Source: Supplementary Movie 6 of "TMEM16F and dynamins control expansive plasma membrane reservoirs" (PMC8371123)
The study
The authors raise calcium inside cultured mammalian cells, follow the area of the plasma membrane, and test what the lipid scramblase TMEM16F and the membrane adapter dynamin do in it.

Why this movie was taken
It belongs to a set of experiments asking where membrane added to the cell surface comes from. Cells carried lysosome-specific probes or fluorescent protein markers for ER, lysosomes or trans-Golgi. One live cell is shown in a single two-colour confocal view. Green is most likely one of these organelle labels; which one is not stated in the text available. Red is probably a label added outside the cell, either rhodamine-heptalysine (K7r, binds exposed phosphatidylserine) or Trypan Blue (binds surface sugars and proteins); this is unsure. Cell line, and how and when calcium was raised (ionomycin or Na/Ca exchange in the study), are not stated for this movie. There are 24 frames; the printed clock runs from 00:00 to 03:50, marked "sec" but probably min:s, so about 10 s per frame. Scale bar probably 5 µm.

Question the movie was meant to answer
Where are the green and red signals over time, and does either change in position, brightness or overlap?

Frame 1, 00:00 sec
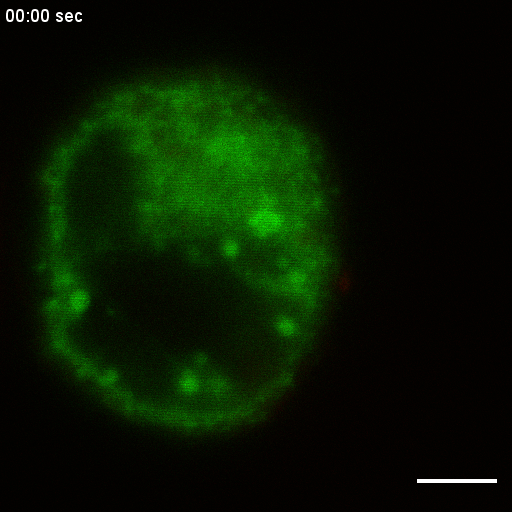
The cell is at rest, or close to it, with its organelle membranes inside and a surface that binds almost none of the external label. It is a rounded cell, about 18 by 23 µm if the bar is 5 µm. The organelle marker fills a thick mass of cytoplasm on one side and a thin rim around a large, lobed unlabelled region, probably the nucleus. The marker shows both a cloudy, mesh-like pool and several compact bodies of about 1–2 µm. The pool would suit ER and the bodies would suit lysosomes or trans-Golgi elements, so this frame does not identify the organelle.

In resting cells generally, flippases keep phosphatidylserine on the inner leaflet. Raised calcium opens TMEM16F, which scrambles lipids between leaflets; calcium can also make lysosomes fuse with the plasma membrane. The experiment asks whether membrane added to the surface comes from the marked organelle. If it did, the marker might reach the cell edge or its bodies might disappear.

The external label shows only one faint spot beside the cell. If it is K7r, little phosphatidylserine is exposed yet; if it is Trypan Blue, few binding sites are available. The label may also not have been added yet, so the dark surface alone cannot prove an intact resting membrane.

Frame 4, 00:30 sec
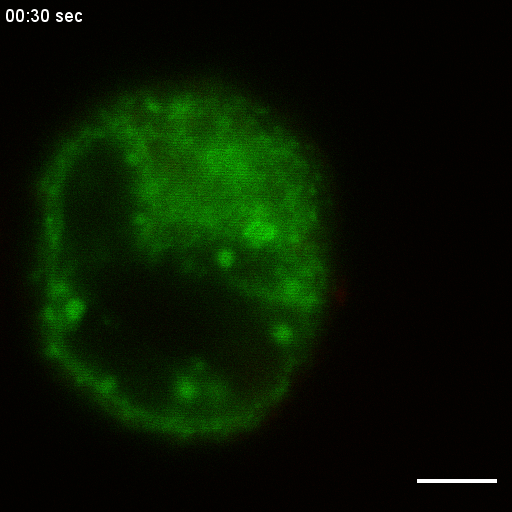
The cell shows no surface response in these 30 s: the marked membranes stay inside, and the external label does not spread along the plasma membrane. If the label is K7r and already in the bath, scrambling has not yet exposed detectable phosphatidylserine; if it has not been added, the surface remains uninformative.

Each large marked body persists at similar brightness and keeps its place relative to its neighbours and the probable nucleus. None discharges or fuses with the cell edge, so there is no sign yet of these bodies giving membrane to the surface. The cell and its bodies shift together by roughly 0.6 µm, which fits stage drift or passive movement better than organelle transport. The faint external spot shifts with them, so it may be debris stuck to the cell or the dish.

Only the finer pool in the thick cytoplasm rearranges, with small puncta becoming clearer near its outer edge. This is probably ordinary organelle motion, or structures moving through the focal plane.

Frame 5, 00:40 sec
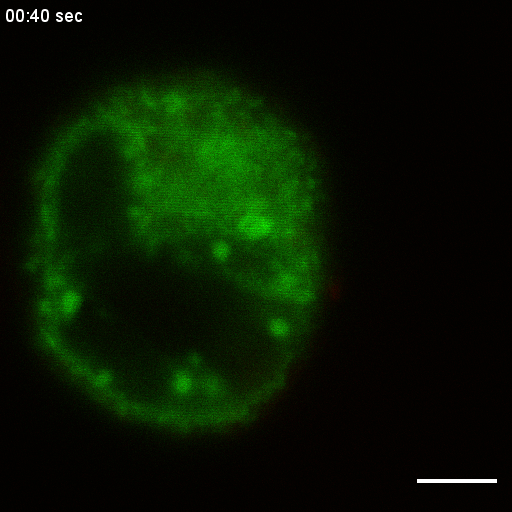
The cell still shows no calcium-type surface response: the external label stays off the plasma membrane, and the marked membranes stay inside. Either scrambling and membrane addition have not begun at a detectable level, or the stimulus or label has not yet arrived; the bath itself is no brighter.

The large marked bodies keep their brightness and their spacing from one another, and none discharges or merges with the cell edge. The bodies, the rim and the probable nucleus all shift together by about 0.5 µm, reversing the earlier direction, without any clear change in the cell's size or outline. Motor-driven transport would move organelles separately, so the whole cell or the stage has moved. Earlier 10 s steps were already 0.3–0.4 µm and had reversed once, so this is continued jitter rather than a new disturbance. The faint external spot travels with the cell and does not spread, so it still does not mark a growing site of exposed lipid.

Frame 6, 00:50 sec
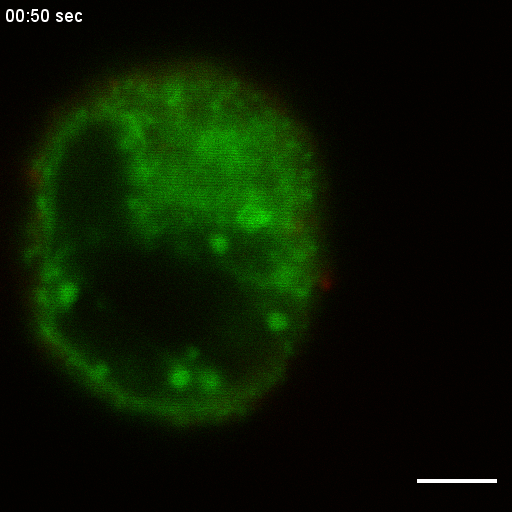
The cell surface is probably beginning to bind the external label. A faint, patchy fringe now appears along much of the plasma membrane, with a stronger spot on the side bordered by thin cytoplasm, where there was almost none 10 s earlier. If the label is K7r, this would fit the first phosphatidylserine exposed by TMEM16F as calcium rises; if it is Trypan Blue, new or newly accessible binding sites. Label only now reaching the cell would look similar, and the signal is weak enough that later frames must confirm it. The earlier external spot also brightens and sits closer to the cell, so it may be surface-attached after all.

The marked organelles show no matching response. The large bodies persist inside, and none empties at the labelled edge; one near the thin rim looks brighter, probably by coming into focus. The bodies shift together again by about 0.4–0.6 µm, slightly more at the thick-cytoplasm end, which could be tilt, drift or slight swelling.

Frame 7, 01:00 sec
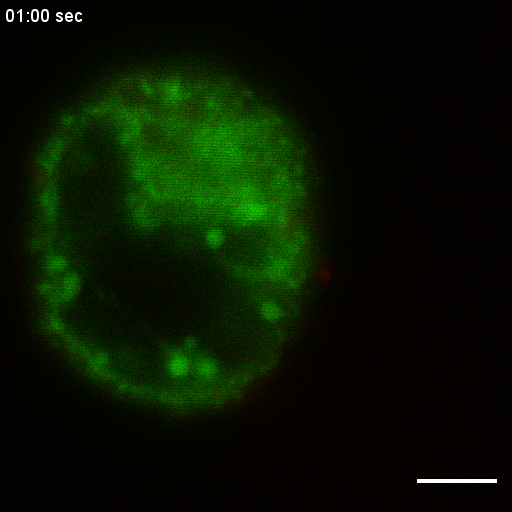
The cell contracts in optical section. Marked bodies at opposite ends and on opposite sides draw about 4% closer together within 10 s, and the thin-rim end moves inward by about 0.8 µm while the thick-cytoplasm end hardly moves. Drift alone would shift everything equally, and refocusing alone would not bring the same bodies together along both axes. In other cells, raised calcium can open K⁺ and Cl⁻ channels, so salt and water leave and the cell shrinks; a changed bath solution could do the same. Focus has also shifted, since puncta along the rim look sharper, so the size of the change is uncertain.

The surface loses most of the label it gained at 00:50. The fringe around the cell and the spot beside it both fall most of the way back, leaving a faint remnant. The binding at 00:50 was therefore real but brief, as a short exposure to label followed by its removal would give; lasting phosphatidylserine exposure with label still present should not fade so fast. The large marked bodies persist, with none visibly emptying at the plasma membrane, so this organelle still shows no sign of supplying surface membrane.

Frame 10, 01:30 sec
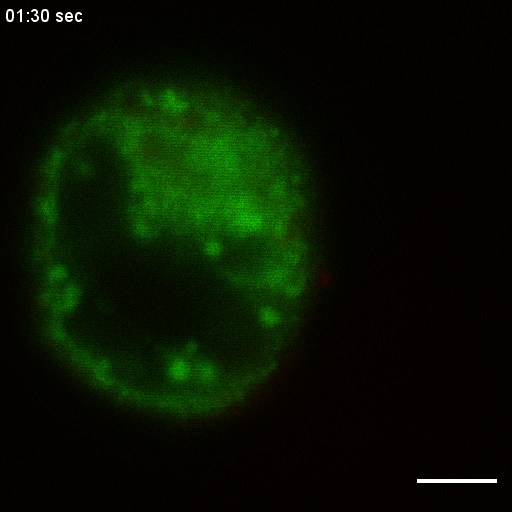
The cell still shows no calcium-type membrane response. The external label forms no continuous signal along the plasma membrane, and its spot beside the cell dims further, so neither phosphatidylserine exposure nor new binding sites can be claimed.

The optical section keeps shortening along the cell's long axis: marked bodies in the thick cytoplasm move about 0.6–0.7 µm toward the thin-rim end, while those near that rim move only about 0.3 µm the same way. Bodies across the short axis hardly converge. Shrinkage through ion and water loss would probably narrow the cell more evenly, so tilting or a changing focal level now seems likelier than the volume loss I suggested at 01:00. A faint body sharpening within the probable nucleus's lobe, and a small unlabelled gap opening in the thick cytoplasm, fit this, although a swelling vacuole could also produce the gap.

The large marked bodies persist. The isolated one beside the probable nucleus fades slightly without approaching the surface, which suggests focus or bleaching rather than exocytosis.

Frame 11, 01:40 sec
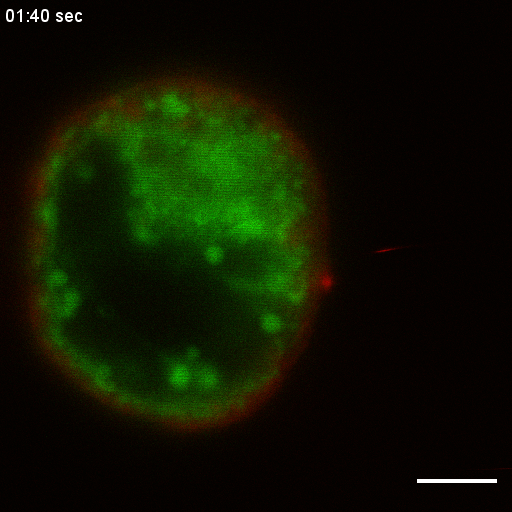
The cell surface now binds the external label around its whole circumference, within a single 10 s step, because label has reached the cell. A nearly continuous band lies just outside the marked cytoplasm, where the previous frame showed only a trace. The bath brightens at the same moment on all sides, the spot beside the cell brightens, and a labelled streak, probably a particle carried by flow, appears in the bath. A rise in detection gain does not explain this, since the cytoplasm and probable nucleus gain only about as much as the bath.

The band therefore reports sites already open to the bath when label arrives, not the moment they became so. If this is K7r, some phosphatidylserine is exposed over the whole membrane, by TMEM16F or otherwise; if it is Trypan Blue, ordinary surface sugars and proteins would suffice. The frames do not show when calcium rose.

The marked organelles do not take part visibly. The large bodies keep their brightness, none empties at the surface, and the marker does not move into the labelled band. They shift together by about 0.3–0.4 µm, away from the thick-cytoplasm end, which fits passive movement of the cell. Surface labelling therefore appears without visible loss of these bodies, although small vesicles could fuse undetected.

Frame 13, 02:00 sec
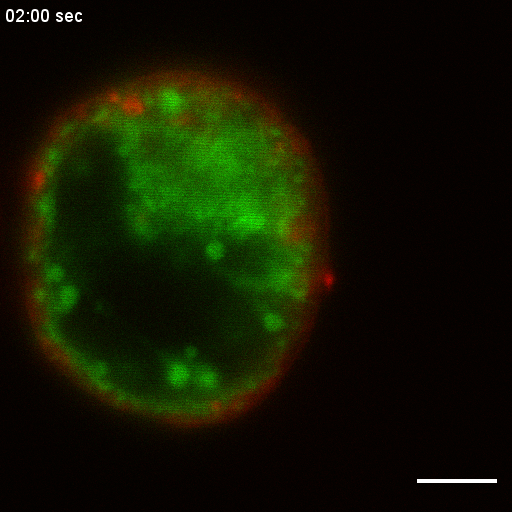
The cell now concentrates external label at particular sites along its edge, which supports the sustained surface binding noted at 01:40. A faintly labelled, rounded structure about 1.3 µm across, just inside the edge beside a marked body, brightens stepwise without travelling. A patch on the adjacent thin rim and smaller spots elsewhere brighten too. Growth in place suggests label entering folds or pockets of plasma membrane open to the bath, with more phosphatidylserine exposed there if the label is K7r, or more sites bound if it is Trypan Blue. Local membrane addition, new endocytosis or slow label penetration remain possible, and one optical section cannot show whether the pockets stay open.

The labelled structures lie mostly between the marked organelles, whose large bodies persist, so that organelle is not their obvious source.

Marked bodies near opposite edges separate by about 0.25 µm (1–2%), which may be slight expansion or refocusing.

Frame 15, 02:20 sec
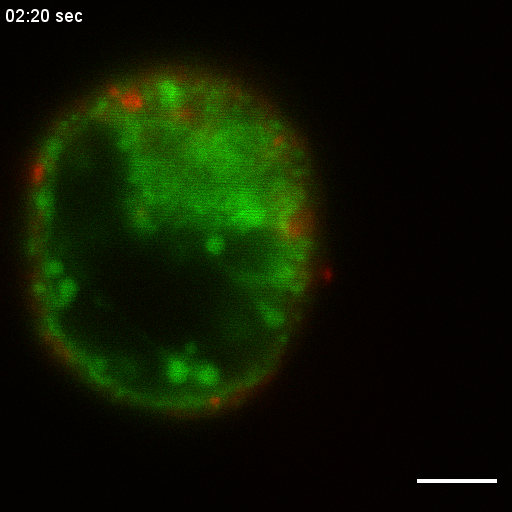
The cell loses external label from its open surface while discrete sites at and just inside its edge keep more of theirs. The bath, the surface band and the spot beside the cell are still bright at 02:10 and all drop together by 02:20, so label has probably been removed from the solution. The rounded structure beside the marked body, the thin-rim patch and a pocket on the flank opposite stay bright, and a site in the thick cytoplasm sharpens. Slower loss suggests restricted exchange with the bath, as in deep surface folds, though closed endocytic compartments would also hold label. No pocket is seen pinching off.

The shared fall with the bath means the fading band need not report phosphatidylserine returning inward or membrane being retrieved.

The large marked bodies persist, with no visible discharge. Those at opposite ends separate by about 0.25 µm (1–1.5%), with little widening; the cell is largest at 02:10 and has begun to narrow again by 02:20. Slight swelling or tilt could do this. The marker's fringe looks clearer as external label fades, which does not show marker entering the plasma membrane.

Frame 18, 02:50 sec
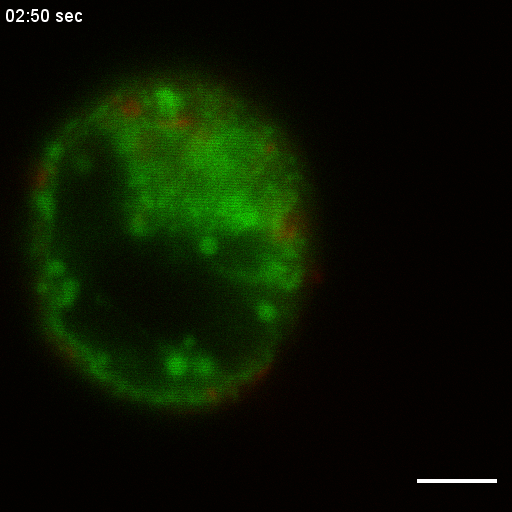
The cell is shrinking in section. Marked bodies at its opposite ends draw about 0.7 µm closer, and bodies on opposite sides about 0.3–0.6 µm, roughly 4% on both axes and fastest in the last 10 s. Refocusing alone should not bring the same compact bodies together sideways, so the volume loss I set aside at 01:30 regains weight. In other cells, calcium-activated K⁺ and Cl⁻ efflux draws water out. Here the shrinkage follows removal of the label solution, as the contraction at 01:00 followed the brief labelling at 00:50, so the solution change itself may be the cause; tilt is not excluded.

The surface label keeps fading now that little label is left in the bath. The band and the spot beside the cell are mostly cleared, while the rounded structure, the thin-rim patch, the flank pocket and a site beneath the marked body lose label over tens of seconds. This order fits escape from narrow spaces open to the bath, better than phosphatidylserine returning inward or membrane retrieval; bleaching may add to it.

The large marked bodies remain inside, although one of the pair near the thin rim dims without visible fusion. They still show no transfer of marker to the plasma membrane.

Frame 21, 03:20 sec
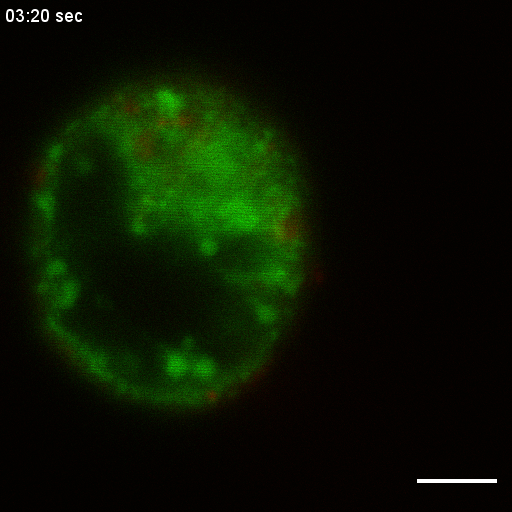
The cell now shows external label in a rounded structure about 1.5 µm across, roughly 3–4 µm inside its edge in the thick cytoplasm. It was barely visible at 02:50, clears by 03:00 and then persists, while the rounded structure nearer the edge fades in place. No labelled body travels between them, so this is not visible inward transport. It could be an endocytic vacuole, a deep surface fold open to the bath, or a labelled compartment entering the focal plane. Because the bath and surface hold little label here, its appearance owes more to refocusing, or to label spreading within a fold, than to new uptake. Small marked puncta sharpen at the same time.

The new structure sits where the organelle marker is weak, so external label and marker stay largely separate. The large marked bodies persist, and the dimmed one near the thin rim recovers, arguing against discharge there. Surface label remains weak, with no renewed spread.

The contraction runs on to 03:00, by a further 1–2%, then partly reverses, so spacing at 03:20 is within about 1% of that at 02:50. The cell has stopped shrinking but has not regained its 02:10 size.

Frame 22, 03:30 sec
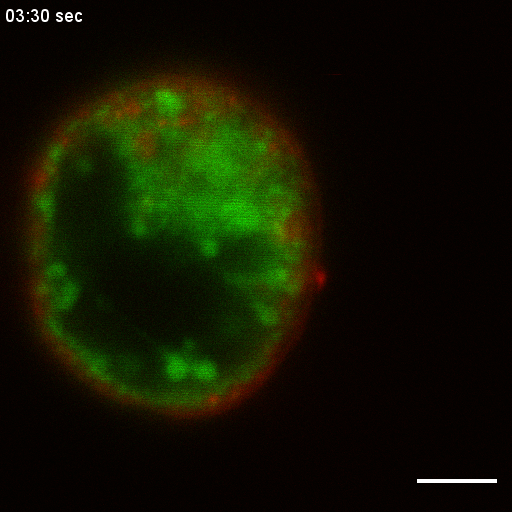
The cell surface is binding the external label again, around nearly its whole circumference and within one 10 s step, somewhat more strongly than at 01:40. Label has returned to the bath: the solution brightens on all sides at the same moment, the spot beside the cell brightens and a faint streak appears, as at 01:40. The cytoplasm and probable nucleus gain little more than the bath, so a detection change does not explain it. Binding sites therefore remained available while the surface was dim, and a new calcium rise or a reopening of TMEM16F is not needed. If the label is K7r, phosphatidylserine had stayed exposed; if Trypan Blue, its binding sites are simply refilled.

Existing sites just inside the edge brighten with the band, as surface folds open to the bath would. The deeper rounded structure stays in place and gains less, so label may reach it slowly, or it may be closed.

The large marked bodies persist and their marker stays mostly inside the labelled band, so this organelle still shows no visible discharge. Bodies at opposite ends separate by only about 0.15–0.2 µm (1%), too little to claim swelling.

This recovery means irreversible bleaching cannot alone explain the fading at 02:50.

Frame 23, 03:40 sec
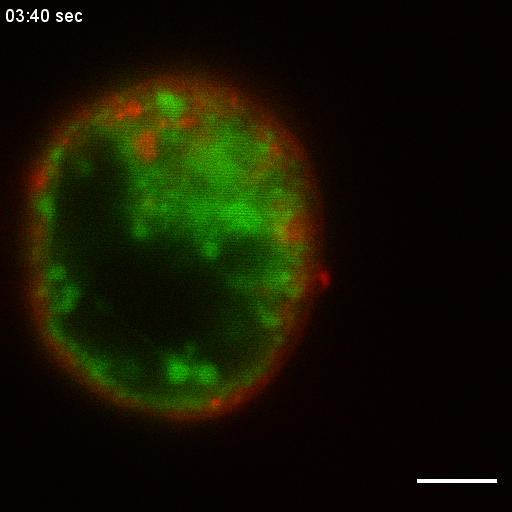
The cell is now accumulating external label in its inner structures faster than on its surface. The deep rounded structure in the thick cytoplasm, which lagged at 03:30, brightens by about 70% in place, as do sites just inside the edge. The band gains about a quarter, and the spot beside the cell and the bath gain less. A uniform detection gain would raise them all alike, so this order suggests label filling surface-connected folds or vacuoles with a delay. If the label is K7r, phosphatidylserine is probably accessible on their membranes. Endocytosis or refocusing remains possible, since the structures also sharpen and no labelled carrier is seen travelling inward. The slow gain at 03:30 now looks more like slow access than closure.

The large marked bodies persist beside these structures with little overlap, and none dims or discharges. Small labelled patches appear next to a drawn-out marked body near the edge, but that body keeps its brightness and no marker spreads into the plasma membrane. Spacing between bodies changes by 1% or less, so swelling is not evident.

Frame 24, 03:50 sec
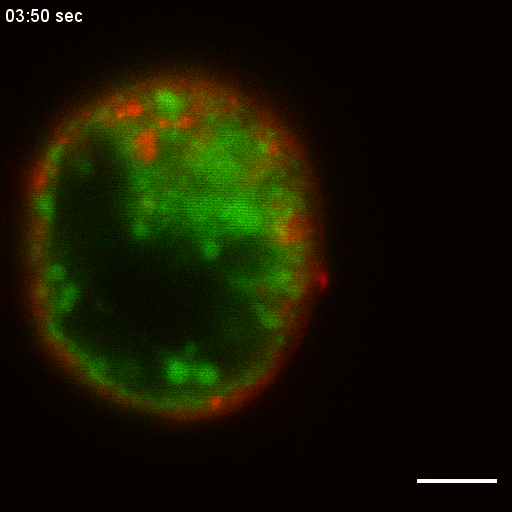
The cell keeps loading external label into its inner structures while the surface band and the spot beside the cell stay level and the bath falls slightly. The deep rounded structure brightens by about another 30% in place, and the small sites around the nearby marked body gain less. This continues the delayed filling suggested at 03:40, probably of folds or vacuoles reached slowly from the bath. The sites also sharpen, so some refocusing is possible, and no carrier is seen moving inward.

The large marked bodies persist with nearly unchanged spacing, and no marker spreads along the plasma membrane. A tiny punctum deeper in the thick cytoplasm and a patch near the edge show both signals, but structures stacked within the optical section could explain this, so fusion is not established.

Across the movie, the surface gains label when label appears in the bath and loses it when the bath clears, with inner sites following more slowly both ways, and these bodies never visibly discharge. That argues against their full collapse into the surface as a large membrane source here. In calcium-stimulated fibroblasts, however, most lysosomes release only part of their contents and keep their membrane proteins at the fusion site [PMC439782], so partial or small-vesicle fusion could pass unseen. The uncertain label and stimulus timing leave scrambling unproven.

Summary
Cells normally keep phosphatidylserine on the inner leaflet. Raised calcium can open TMEM16F, which exposes it, and can drive organelle fusion with the plasma membrane. This cell kept its marked organelles inside throughout. External label bound its whole surface three times: weakly and briefly at 00:50, strongly from 01:40 to 02:10, and strongly again from 03:30. In the two strong episodes the bath brightened with the surface, and it dimmed with the surface at 02:20, so label was probably washed on and off; a change in detection gain does not fit. Discrete sites at and inside the edge filled after the surface and emptied after it, as spaces with slow access to the bath would. The rhythm therefore reports label delivery, and does not show when calcium rose or whether lipids were scrambled. The large marked bodies persisted without visible discharge. The cell's section changed by several percent along with the label episodes and ended slightly smaller.

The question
The movie answers partly. The organelle marker stays in the cytoplasm as a diffuse pool plus compact bodies (00:00 to 03:50). Its bodies vary in brightness and focus, but their marker does not visibly spread along the plasma membrane. The external label changes greatly: nearly absent at 00:00, around the edge and in patches at 02:00, weak at 03:20, then strong at the edge and in inner structures at 03:50. Overlap remains small; the few sites showing both at 03:50 may be stacked structures. The marked organelle therefore shows no evidence of being a large membrane source. Partial or small-vesicle fusion remains possible, since calcium-stimulated lysosomes in fibroblasts often keep their membrane proteins at the fusion site [PMC439782]. The organelle's identity, the label and the calcium timing remain unresolved.

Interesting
1. Inner labelled sites lag the surface both when label arrives (01:40–02:10, 03:30–03:50) and when it leaves (02:20–03:20), and they sit mainly between marked organelles. The authors' supplement describes such puncta as plasma-membrane invaginations that lose label when it is washed off, and their Trypan Blue movies show sites that empty over tens of seconds. I am fairly sure of the lag and moderately sure that the sites near the edge are open. The deep structure appeared during the dim period, so it is less certain. A membrane-impermeant quencher, z-stacks and dynamin inhibition would separate open from closed compartments.

2. The marker in the thin rim looks more beaded, and a compact body near the edge in the thick cytoplasm brightens by about half between 01:30 and 02:10, then stays prominent. Organelle fragmentation or clustering is possible; calcium can fragment ER in other cells. Confidence is low, because focus changed. Z-stacks with a second organelle marker and a calcium reporter would test it.

3. The cell's section shrinks about 4% on each axis at 01:00, just after the first labelling, widens by nearly 4% during the second, shrinks 6–7% after label leaves (02:10–03:00) and widens about 2% during the third. It ends about 4–6% smaller than at the start. The same bodies converge on both axes, so refocusing alone is not enough. Solution changes with slightly different osmolarity or flow, or calcium-driven ion and water loss, could do this; tilt may contribute. Confidence is moderate in the pattern, low in the cause. Volume imaging with simultaneous capacitance, and a solution switch without label, would test this.

